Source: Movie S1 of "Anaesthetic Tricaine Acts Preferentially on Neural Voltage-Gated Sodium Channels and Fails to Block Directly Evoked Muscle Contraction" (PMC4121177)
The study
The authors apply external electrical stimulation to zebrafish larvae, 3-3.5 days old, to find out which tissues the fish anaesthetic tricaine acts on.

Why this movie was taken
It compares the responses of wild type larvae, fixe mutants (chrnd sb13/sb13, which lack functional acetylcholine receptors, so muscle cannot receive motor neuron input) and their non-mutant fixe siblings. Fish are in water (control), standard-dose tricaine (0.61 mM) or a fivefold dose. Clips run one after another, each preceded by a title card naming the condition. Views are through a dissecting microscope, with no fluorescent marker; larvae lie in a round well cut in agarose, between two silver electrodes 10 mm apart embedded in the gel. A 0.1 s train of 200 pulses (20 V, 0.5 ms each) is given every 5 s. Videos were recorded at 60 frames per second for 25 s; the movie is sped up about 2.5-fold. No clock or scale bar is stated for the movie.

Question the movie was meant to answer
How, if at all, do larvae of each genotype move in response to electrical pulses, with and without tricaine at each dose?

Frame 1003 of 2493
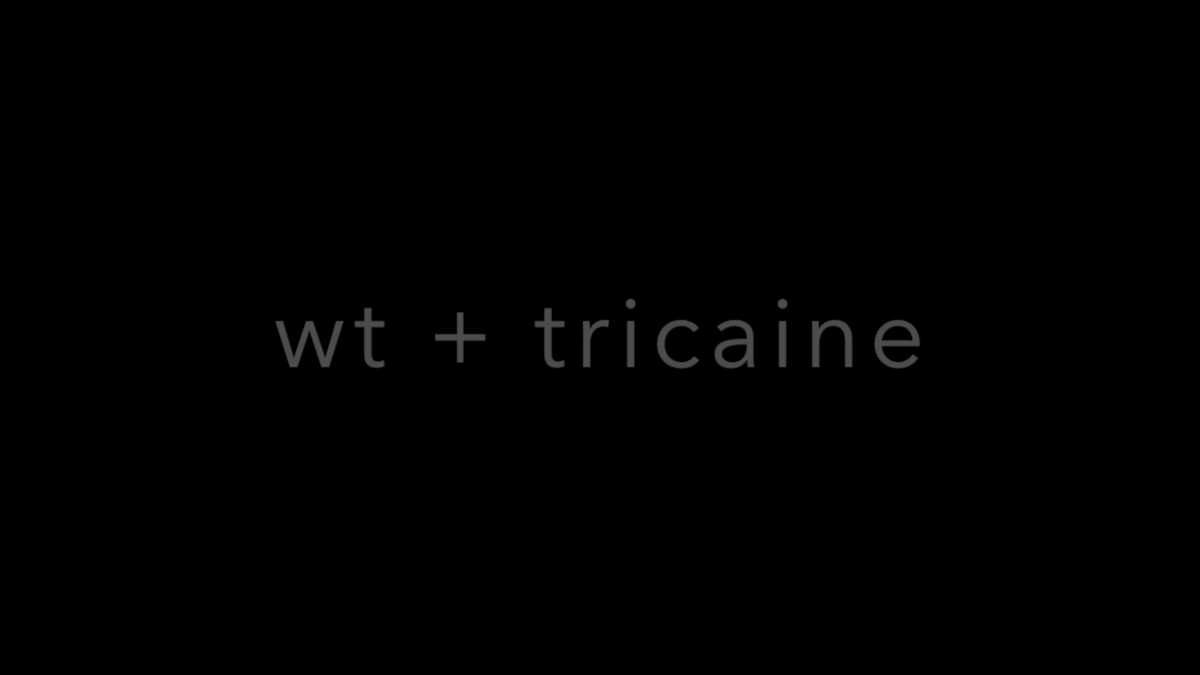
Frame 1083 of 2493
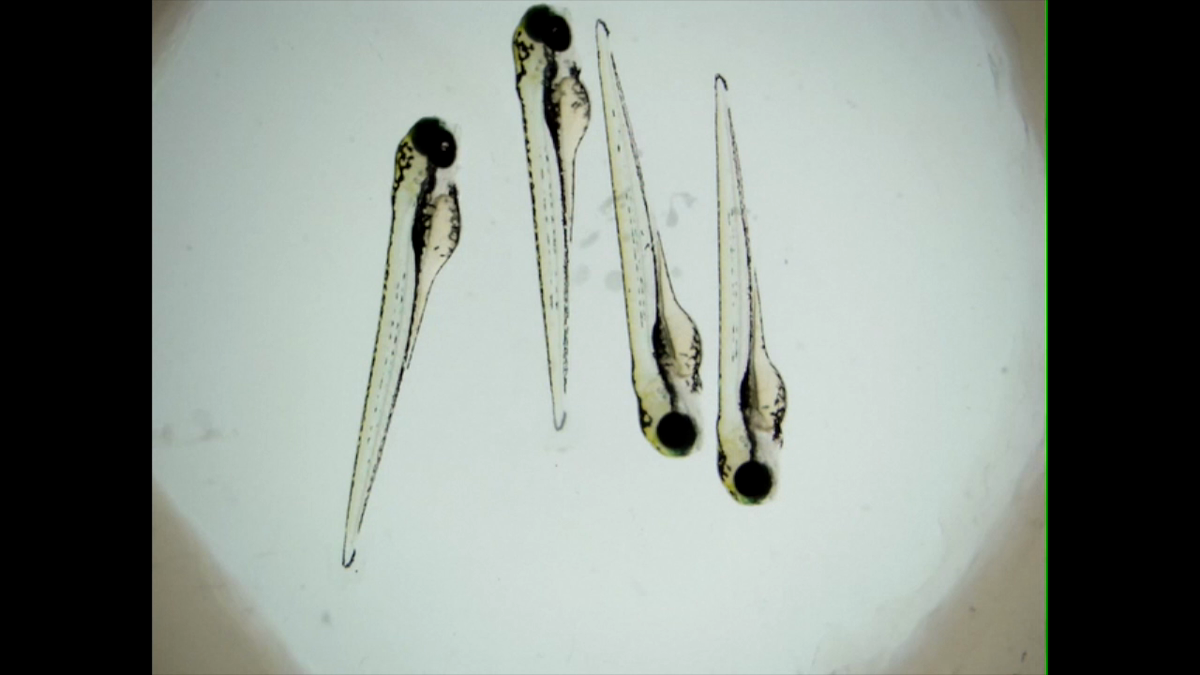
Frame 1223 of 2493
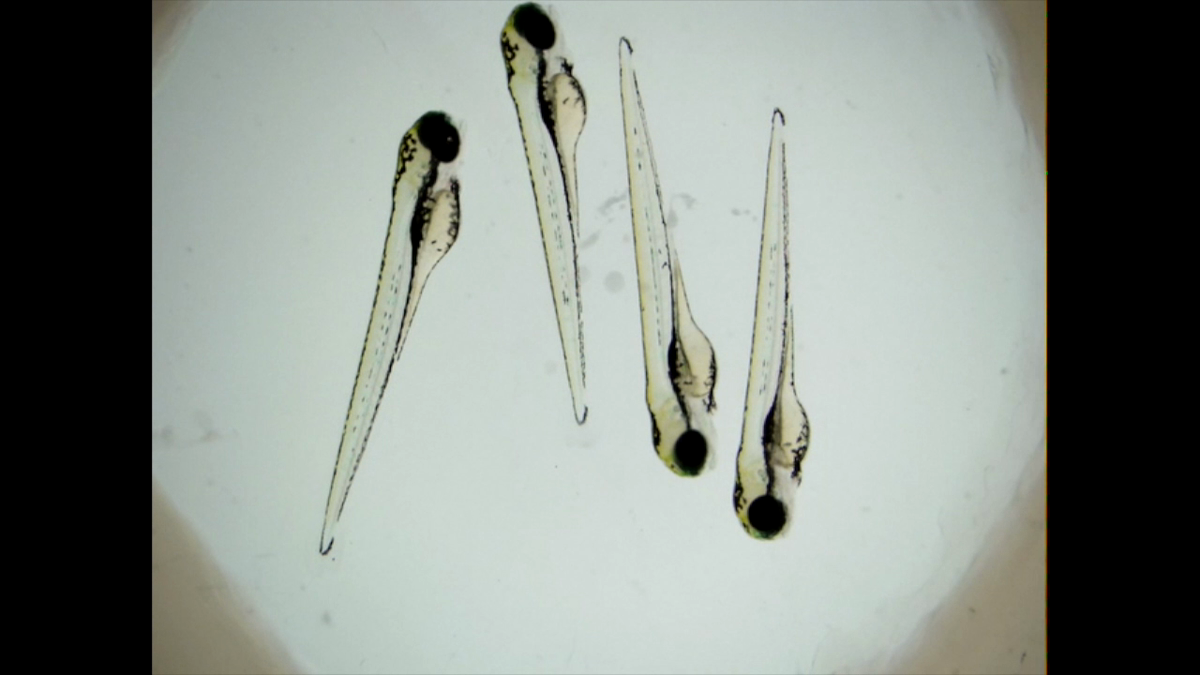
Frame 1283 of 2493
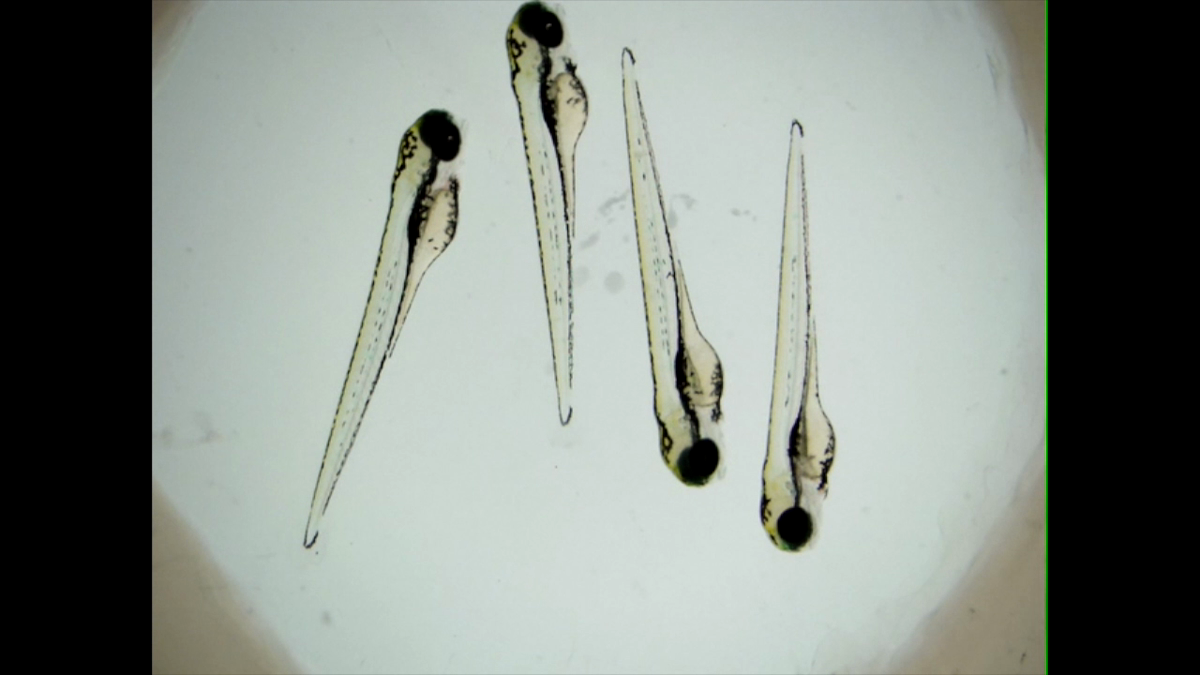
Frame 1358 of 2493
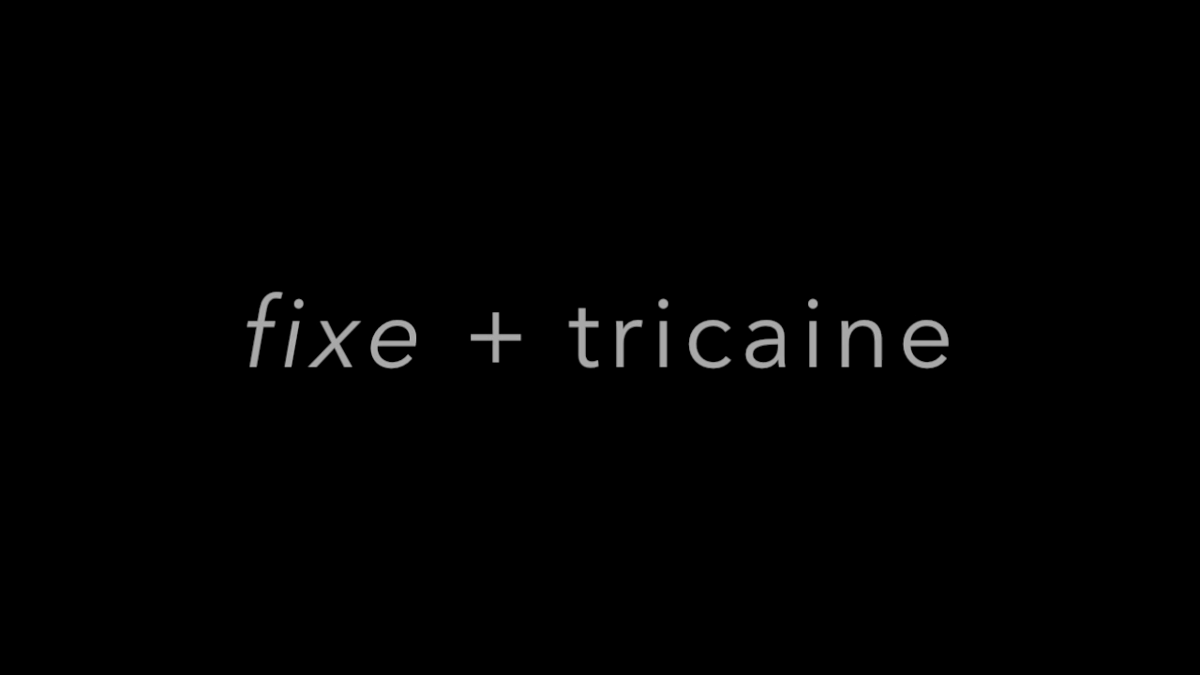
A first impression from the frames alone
At each train in tricaine, one pair of wild type larvae arches in plane while members of the opposite pair lift or roll. Seen: near 1101 the reversed pair is thrown up and rolled (blurred, both eyes showing at 1105) while the head-up pair arches modestly. Near 1166 the reversed pair arches while one head-up larva lifts and rolls. Near 1226 the head-up pair arches and one reversed larva rolls. Near 1286 the reversed pair arches and a head-up larva lifts. The first train (about 1041) is less clear, because all four bow. Mutants, with or without drug, are never seen to lift or roll. Inference: in larvae lying on their sides, a lift or roll would be a left-right bend. One field polarity may therefore drive symmetric direct muscle shortening (dorsal arch), while the other excites something lateralised, perhaps motor axons or reticulospinal cells that escaped the block. This would be a hidden nerve-dependent part in larvae that look anaesthetised. Alternative: the dorsal bow simply tips larvae that rest more exactly on their sides.

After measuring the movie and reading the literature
Pulse direction picks arching or jerking in anaesthetised fish
In four anaesthetised normal zebrafish larvae, shocks of one direction made the body arch cleanly and shocks of the other direction gave a smeared, rolling jerk, while four larvae lacking muscle acetylcholine receptors showed the same arch but no smeared jerk; why they differ is untested.

The test that would settle the cause, receptor block in wild type with logged polarity and a side view, is not in these data. What follows rests on four wild type larvae in one clip, with four mutants per mutant clip.

Larvae lie along the field, two facing each way, and polarity was reversed between trains (Methods). Each train is thus two experiments: one field direction for the head-up pair, the opposite for the head-down pair.

In wild type larvae in standard tricaine the arching pair alternates on five of five trains, including the first, which had looked unclear. The arching pair bends dorsally in ten of ten larva-trains. The opposite pair loses sharpness in ten of ten (median 0.61 of baseline), with bends of either sign and sometimes a roll that shows both eyes. Three of four larvae separate the two responses cleanly; larva 3 does not.

Receptor-null mutants show the same alternating arch, so it is direct muscle activation with a preferred field direction. Their off-polarity movement is small and sharp: sharpness falls in none of eight larva-trains. Off-to-on movement is 0.83-1.96 in wild type with tricaine, 0.37-0.47 in undrugged mutants and 0.02-0.10 in drugged mutants. Off exceeds on in only two of five wild type trains, both with the head-down pair off.

Several results cut against the first reader. Side-lying mutants roll slightly at every train, under both polarities. Roll also occurs in an arching wild type larva. 'Lift' is uncertain because frames are blended (ghost tails). A few frames at 1061-1066 are misplaced between trains.

The cause of the smeared jerk is undecided. A contribution from motor axons or terminals would explain its absence in mutants. But mutant muscle has never been active, keeps a weak and partly ventral off response, and its off-to-on ratio falls with tricaine, so muscle excitability alone can change the ratio. Posture may add to rolling. Left-right bending is visible only in two already rolled larvae.

The paper plots only pooled tail displacement (Figs 1 and 2) and calls tricaine-treated larvae indistinguishable from mutants. Its sibling still shows a rolled, smeared larva, the mutant still a sharp one, without comment. The nearest opened result, alternating-end activation in isolated mouse fibres (PMC4743112), already covers polarity dependence. What seems new is the pair of movements chosen by field direction, one missing in receptor mutants; searches covered only open papers.

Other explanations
1. Purely direct muscle effect (about 0.4): the off polarity excites other fibres (ventral or one side), weakly in never-active mutant muscle and strongly in wt. FOR: undrugged mutants keep a real off movement (ratio 0.37-0.47) with a slight ventral shift in 6 of 8 larva-trains; both head-down wt larvae bend ventrally at 1226; tricaine cuts the mutants' off movement further than their on movement (ratio 0.02-0.10), so the ratio varies with muscle excitability alone. AGAINST: wt in the same drug does the reverse, with arch size like undrugged mutants.
2. Mechanical tipping from resting posture, adhesion or well curvature (about 0.2). FOR: two of four mutants rest with both eyes showing and so cannot tip as much; side-lying mutants roll slightly under both polarities; larva 3 smears under both; off exceeds on only when the head-down pair is off. AGAINST: larvae 1, 2 and 4 switch between sharp arch and smear in step with polarity; side-lying mutants (head width 38-41 px, wt 38-48) do not smear.
3. Video artefact (under 0.05 for the whole pattern): blending and misplaced frames are real, but blur hits mainly the off pair while the on pair in the same image stays sharp.
4. Tricaine block incomplete at first, so a reflex survives: the legend notes more movement at the first pulse and suggests use-dependent block. The off smear persists at train 5, without swimming.

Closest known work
Nearest: PMC4743112 (opened at passages): mouse muscle fibres whose sodium channels are blocked respond at alternating ends as field polarity alternates. Same: field direction decides where muscle responds. Differs: isolated fibres, no nerve, no whole-body movement. 
PMC4121177 (source, opened): same larvae; evoked contraction in tricaine pooled over polarity. 
PMC8996001 (opened at passages): tricaine suppresses premotor and motor responses in larval zebrafish; no field-stimulated trunk movement in those passages. 
PMC4077833 (opened at passages): MS-222 blocks nerve discharge in Xenopus tadpoles, which counts against surviving circuits; does not test direct field depolarisation. 
Recalled only, not found in searches 22, 24, 30: field-direction-dependent Mauthner cell activation in zebrafish; a lead, not a test. 
Left as new: two movement types chosen by field direction in anaesthetised larvae, one of them (the smeared one) absent in receptor mutants. Polarity dependence in itself is not new.

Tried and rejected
Frame-order artefact: misplaced frames at 1061-1066 and a shift of about 4 px in sib + 5X tricaine from 2146, neither at trains 2-5 of the wt clip. Roll as the polarity-specific feature: rejected. Off movement always larger than on: rejected, only 2 of 5 trains. Complete separation by sharpness: rejected for larva 3. Automatic bend angle in fixe + tricaine: too noisy, frame difference used. Sharpness falls with motion as well as defocus, so it cannot prove lift. Sib + 5X tricaine: twitches too small to classify; mainly head-down pair near 2136 and 2261. Undrugged siblings swim out of view; not measured. Mutants matched for resting roll exist only as two larvae.

